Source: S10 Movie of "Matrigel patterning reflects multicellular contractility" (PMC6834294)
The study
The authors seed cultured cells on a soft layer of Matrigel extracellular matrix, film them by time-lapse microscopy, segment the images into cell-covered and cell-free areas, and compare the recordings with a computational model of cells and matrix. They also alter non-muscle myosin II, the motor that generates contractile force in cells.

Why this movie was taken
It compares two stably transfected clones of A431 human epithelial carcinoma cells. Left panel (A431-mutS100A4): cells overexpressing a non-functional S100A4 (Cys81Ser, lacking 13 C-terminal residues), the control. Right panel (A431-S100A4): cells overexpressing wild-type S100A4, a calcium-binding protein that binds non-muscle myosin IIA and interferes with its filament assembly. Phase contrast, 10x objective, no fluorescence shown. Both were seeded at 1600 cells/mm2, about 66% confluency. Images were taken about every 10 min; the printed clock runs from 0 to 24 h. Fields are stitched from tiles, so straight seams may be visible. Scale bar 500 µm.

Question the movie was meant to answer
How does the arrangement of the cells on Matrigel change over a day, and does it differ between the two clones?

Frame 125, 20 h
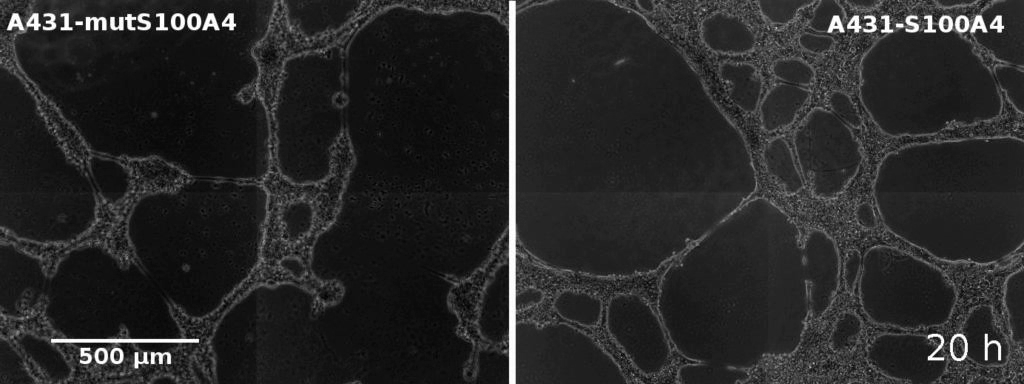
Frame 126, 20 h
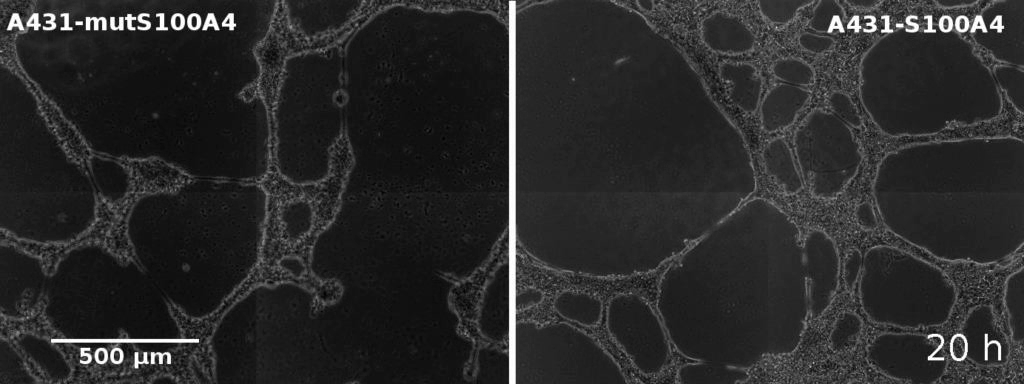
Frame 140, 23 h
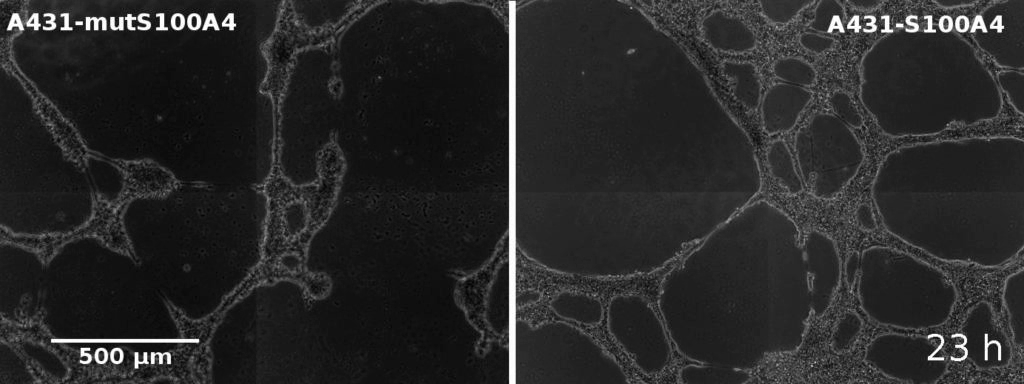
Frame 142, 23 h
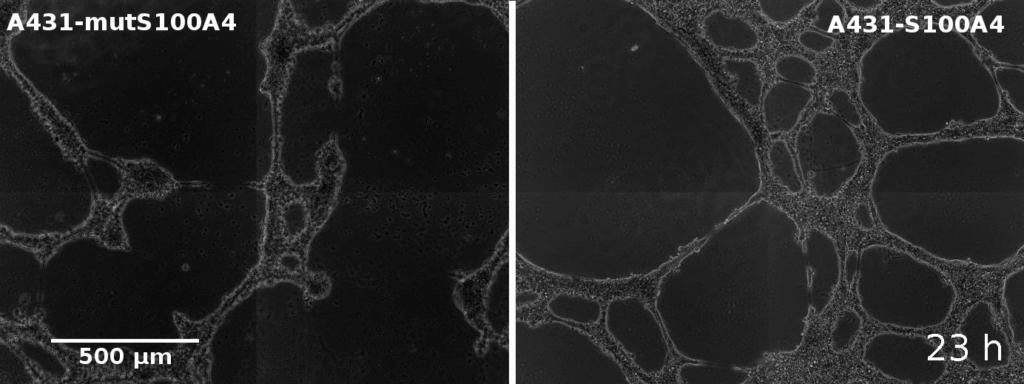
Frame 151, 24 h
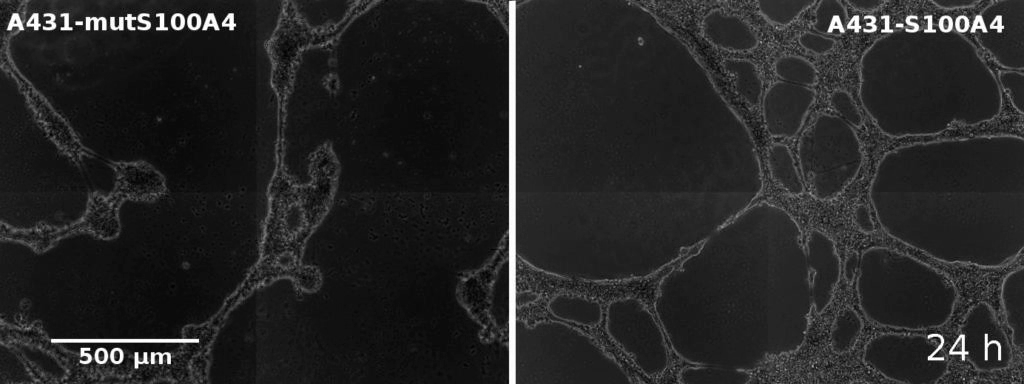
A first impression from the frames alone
A thread almost free of cells keeps two parted cell stubs extended for hours, then releases them one after the other. Seen: cells part near the central node from about 21 h, a faint thread spans the opening, and both stubs stay long and straight until about 24 h. The thread then disappears, the central stub shortens, and the left stub collapses about one interval later. Inference: a bundled matrix strand or a thin cell process carries tension after the cell chain has parted, so the mechanical network outlasts the visible cell network. Segmenting cell-covered area would miss such links. Stub adhesion to the gel could also hold them.

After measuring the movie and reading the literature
Cell-free threads persist where cell cords part
In seven narrow cords of tumour cells on soft gel, a faint stretch without visible cell bodies outlasted the parting of the cells, and in four of the seven a straight cell stub pulled back within about two frames of that thread going.

What cannot be said comes first. Nothing here was stained or cut, so neither the make-up of the thread nor its load is tested, and recoil of whole nodes at thread loss could not be told from jitter.

What is seen: the cord between the left and central nodes of the control clone parts at about 21 h. A phase-dark line, clear of the tile seam, crosses the gap from frame 132 and is last visible at 145. It is marginal in single frames 139-144, and a second contrast test did not separate it there. At 146 it is gone and the central stub is shorter; in the next interval the left stub pulls back about 65 µm. Debris in the gel below hardly moves.

I examined seven A431 bridges chosen by eye, five in this panel and two in S3. All seven show a stretch without cell bodies after the cells part. In four, stubs retract within about two frames of the thread going: the named bridge, a diagonal one whose thread contrast is lost at 139 and whose stubs both jump at 141, a vertical one, and one in S3. In three, shortening is gradual or the stub outlasts the visible thread. In two of the seven, cells advance back over the bare stretch. The release of one stub after the other is a single event at one-frame resolution; the diagonal bridge let go of both together.

The best reading is a strand of condensed matrix left inside the cord. Duration, length and cells moving back along it favour this over a thin cell process, but do not exclude one. The three gradual cases suggest that adhesion to the gel also holds stubs.

The paper reports that narrow clusters break and retract and that the network holds cells and matrix. Its model lumps the two together, and Fig 11, the figure of this experiment, shows an image at 12 h and hole size. The nearest other work opened, PMC6327038, describes permanent matrix condensation and bundles between endothelial cells that may carry force. What remains is the order at rupture: cells part, a bare line stays for hours, then goes. This is a modest extension of a known mechanism. Labelling laminin and membrane, then cutting only the bare stretch, would decide it.

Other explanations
(1) A thin cell process or retraction fibre bears the load: about 25%. For: filopodia-bearing cells; same phase-dark core as cell-covered parts; no stain. Against: a bare span of up to about 180 µm, persistence of about 2-8 h, cells re-advancing along the line in 2 of 7. (2) Stub adhesion to the gel is the main hold: about 10%. For: 3 of 7 bridges did not release promptly; the left stub in B1 stayed straight one frame (146) after its thread stopped being visible; no node recoil was resolved. Against: debris below B1 moved no more than 0.6 px per interval when the stub collapsed; both B2 stubs went in one interval. A part share in the other cases is likely. (3) Seam, focus or compression artefact: under 2%. The line drifts with the bridge, lies off the seam, and recurs elsewhere.

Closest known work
Nearest opened: PMC6327038 (passages): endothelial cells on Matrigel recruit and permanently condense matrix; in synthetic fibres, aligned bundles span up to 300 µm between cells and are proposed to carry force and guide contact. Same: matrix bundles linking cells. Left as new: the order at rupture in an epithelial line (cells part, bare line stays, line goes). PMC6834294 (opened, source): cords break and retract, cell-ECM composite under tension; does not separate the two at rupture. PMC3972096 (passages): breast cells align collagen and force may travel far; collagen, and Matrigel impaired it. PMC12524158 (passages): nothing matching. Papers on cutting collagen tracts between acini and on traction-made Matrigel strands are recalled only; searches did not return them, so absence in print is weakly tested.

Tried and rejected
Node recoil at thread loss: left node moved -2.65 px at 147-148, but ordinary jitter is about 2 px, so not shown. Generic dark-line contrast across bridges: clear for B2 only; B1 fell below its highest decoy after 133 apart from 136; B3 beat decoys in a few frames; B5 and S3 diagonal did not beat them at any useful frame. Some decoys crossed cells or debris and some lines may have been misplaced, so B3, B5 and S3 threads rest on viewing by eye. Automatic tips for S3 diagonal were too noisy, so its collapse also rests on images. Clone comparison: not possible, few thin late bridges in the S100A4 panel.

